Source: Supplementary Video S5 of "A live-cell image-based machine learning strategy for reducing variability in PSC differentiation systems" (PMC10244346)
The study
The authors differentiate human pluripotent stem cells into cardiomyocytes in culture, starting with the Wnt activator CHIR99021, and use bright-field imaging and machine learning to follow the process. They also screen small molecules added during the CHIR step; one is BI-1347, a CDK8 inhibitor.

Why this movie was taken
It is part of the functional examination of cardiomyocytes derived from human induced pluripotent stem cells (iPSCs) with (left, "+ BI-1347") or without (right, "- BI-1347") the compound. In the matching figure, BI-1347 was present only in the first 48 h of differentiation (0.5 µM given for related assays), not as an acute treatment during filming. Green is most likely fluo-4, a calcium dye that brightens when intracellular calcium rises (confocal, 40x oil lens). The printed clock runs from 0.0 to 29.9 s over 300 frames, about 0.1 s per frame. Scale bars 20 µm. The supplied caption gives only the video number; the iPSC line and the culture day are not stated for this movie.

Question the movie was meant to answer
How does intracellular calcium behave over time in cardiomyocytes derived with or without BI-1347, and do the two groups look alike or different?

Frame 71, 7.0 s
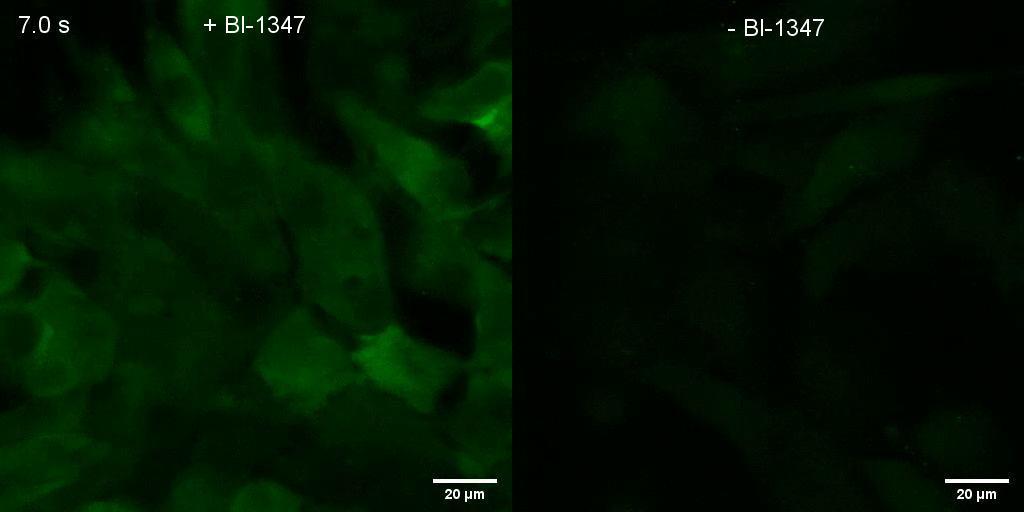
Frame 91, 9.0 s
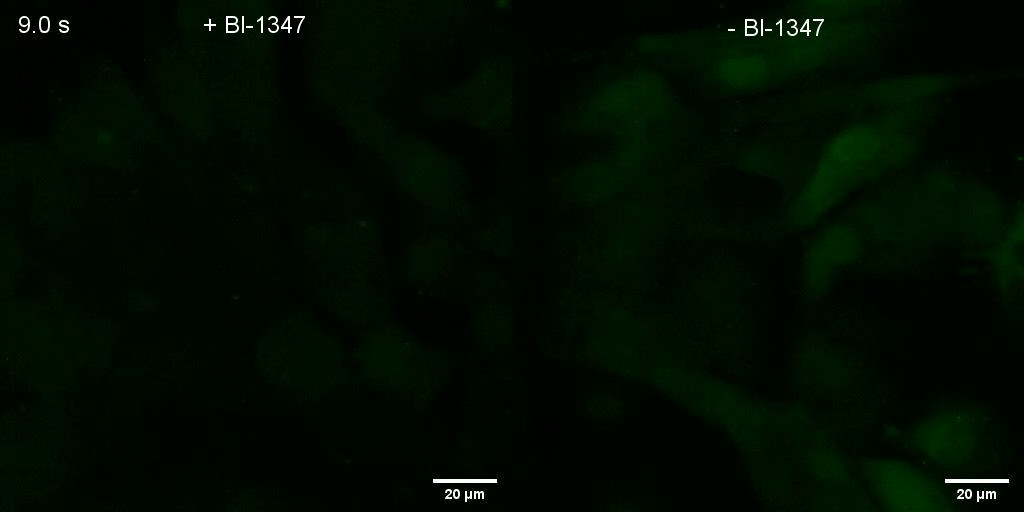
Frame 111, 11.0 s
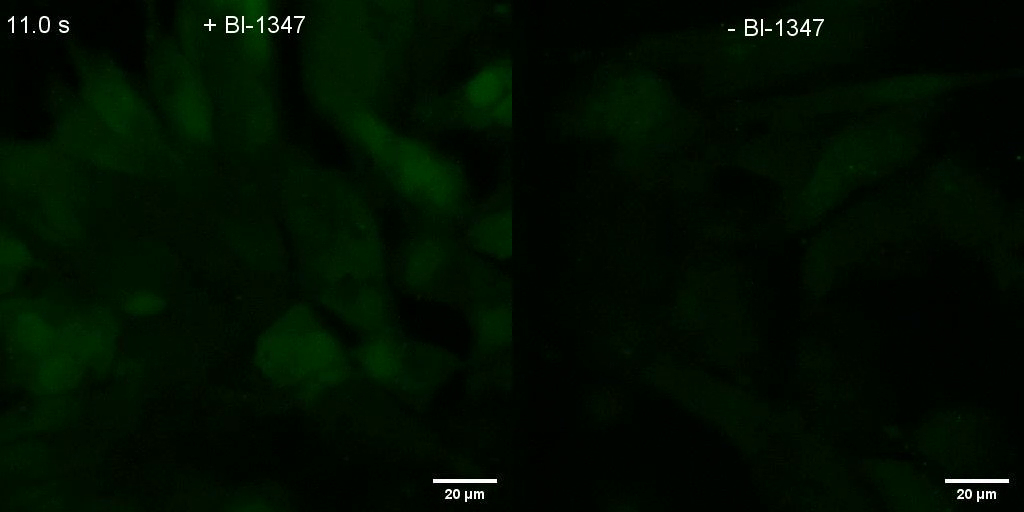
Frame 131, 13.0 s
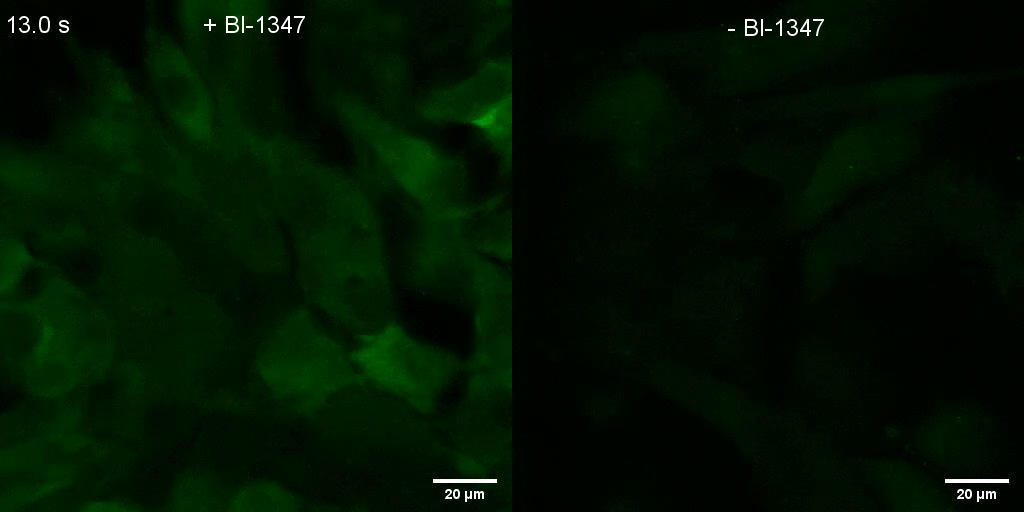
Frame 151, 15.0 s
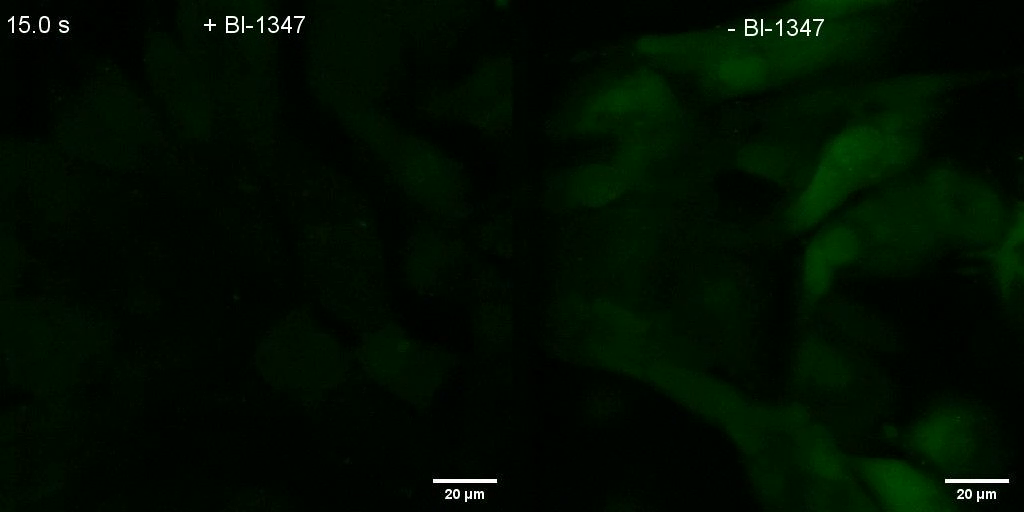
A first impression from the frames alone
Two separated cells release calcium together, and once the field does not follow. Seen: both sites light at about 9.8 to 9.9 s, just before a beat. Both light again at about 12.0 to 12.1 s and die away, and the field fires only about 0.9 s later. The cells between stay dark. Inference: two independent sarcoplasmic reticulum releases could coincide, with stores reloading on the same schedule since the shared beat. A second possibility is a small depolarization shared through gap junctions that reaches release threshold only in the most excitable cells, in effect a failed beat. Calcium diffusing through the dark cells would not explain it.

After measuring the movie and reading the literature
Paired calcium flashes: chance or weak link, undecided
Two heart cells about 80 µm apart twice released calcium at nearly the same time between beats; counting flashes shows no more pairing than chance, a finer comparison hints at a weak link, and no heartbeat was missed.

What is not settled comes first. Whether the two cells are linked cannot be decided from this movie. Voltage, ryanodine and gap-junction tests were not done, and my two kinds of timing test disagree.

Heart muscle cells can release stored calcium locally between beats. The first reader saw two cells about 80 µm apart do this together twice in the BI-1347 field. Both pairs are real: the left cell brightens in frames 97-100 and 121-123, the spindle tip in 99-100 and 120-126, well above noise. Cells on the path stay dark, apart from one spot in a neighbour. In the first pair the left cell leads by about 0.2 s; in the second both peak at frame 122.

Nothing shows a failed beat. Nine of nine beat intervals are 29 or 30 frames, and the beat after the second pair is on time.

Counting events favours chance. The cells match within two frames in 2 of 9 cycles against 1.34 expected (p=0.42). Four tip events have no threshold-crossing left-cell event nearby. Across the field, distant sites coincide 197 times against 211 expected. Most events fall late in the interval: 102 of 135 start 2-7 frames before a beat. But this count test is weak: it usually missed imposed synchrony in 20% of events.

Comparing full traces points the other way. The two cells covary at zero lag (r 0.32-0.46, p below 0.01 with free shuffling, up to 0.11 with restricted shuffling). With both cycles that drew attention dropped, r is 0.27-0.47 and p 0.003-0.058. Yet two cycles supply about 85% of the covariance, one through a left-cell change of about 0.6 grey levels. Dropping that cycle too gives r 0.07-0.35 and p 0.04-0.31. The pair was also chosen by eye.

No strong field-wide synchrony is present: after detrending, mean correlation between distant sites is at most 0.03, nominally significant in some settings.

My best estimate is independent releases timed by the shared beat, about 60%, with a weak link between these two cells about 30%. Both are inference, for one pair of cells in one movie. None of the sampled frames of the four other movies shows calcium imaging.

Fig. 6l plots whole beats only, and passages read do not mention local events. The nearest known result is alignment of diastolic calcium waves in stimulated rat muscle, PMC6062622. All that could be new is unproved covariation in one human cell pair.

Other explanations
Weak real link between these two cells (shared small depolarization or other influence), about 30%. For: the covariation above; 2-5 of 473 distant pairs rank as high in frames 11-2 before the beat with discovery cycles dropped (18 and 9 of 473, or 30 and 37, in other windows). Against: event counts, L's 0.2 s lead in pair 1, silent cells between. Lag does not decide, since local thresholds differ.
True failed beat within that, about 10%: rhythm is not reset or delayed in 9 of 9 intervals, but voltage is unknown.
Field-wide synchrony: about 5%. After detrending mean pair r is 0.002-0.029, with nominal p 0.000-0.32; some settings are significant but tiny and could be shared noise. Raw traces gave larger r (0.123 and 0.072, p<1/300), which mostly vanished with detrending, hence slow drift.
Calcium diffusing through the dark cells: under 2%.
Imaging artefact for the flashes: under 3%. Scanning: in frame 100 the beat front appears near row 350, below both sites, so both precede it, but early excitation is harder to exclude for pair 1 than for pair 2.

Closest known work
Nearest: PMC6062622 (opened at passages). Rat trabeculae with isoproterenol and caffeine: diastolic calcium waves align between neighbouring myocytes, proposed to reflect similarly timed recovery of release channels. Same: shared beat sets timing of local release. Differs: drug-stimulated adult tissue, alignment shown. Left as new: only possible covariation of one distant pair in an unstimulated human iPSC culture, unproved.
PMC9780451 (opened at passages): model of heterogeneous subthreshold calcium signals in sinoatrial cells; it cites Bychkov 2020, not opened.
PMC13466060 (opened at passages): says local releases were reported in human iPSC cardiomyocytes; no pair test in passages read.
PMC2671137 (opened at passages): spontaneous sparks in human ES-derived cardiomyocytes.
PMC3567046 (listing only): sparks in human iPSC cardiomyocytes.

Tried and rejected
My earlier claim that the pairs are shown to be chance: withdrawn. The thresholded field test is weak: with synchrony imposed on 10, 20, 30, 50% of events per cycle it was detected in 0, 2, 11, 16 of 20 runs (all events) and 0, 0, 1, 9 of 20 (large events). Near pairs also show no excess, so they give no positive control. The detrended trace test finds an added 8-grey pulse shared by 20% of sites in 12 of 12 runs in the + field (9-11 of 12 in the - field), but cannot rule out links confined to a few cells.
'Leader swaps' as evidence against a common trigger: weakened, since the second lead is one marginal frame.
First detector: too permissive, replaced in a check. In detrended late diastole rises outnumber dips 72 to 22 (+) and 24 to 9 (-), so a substantial minority of detected events may be noise; - field events are faint. No claim is made on event rate with v without BI-1347.
L did not covary with the cells between in the same windows (r -0.13 to 0.30 across settings); with discovery cycles dropped it did covary with the cell region just below it (r 0.22-0.39).

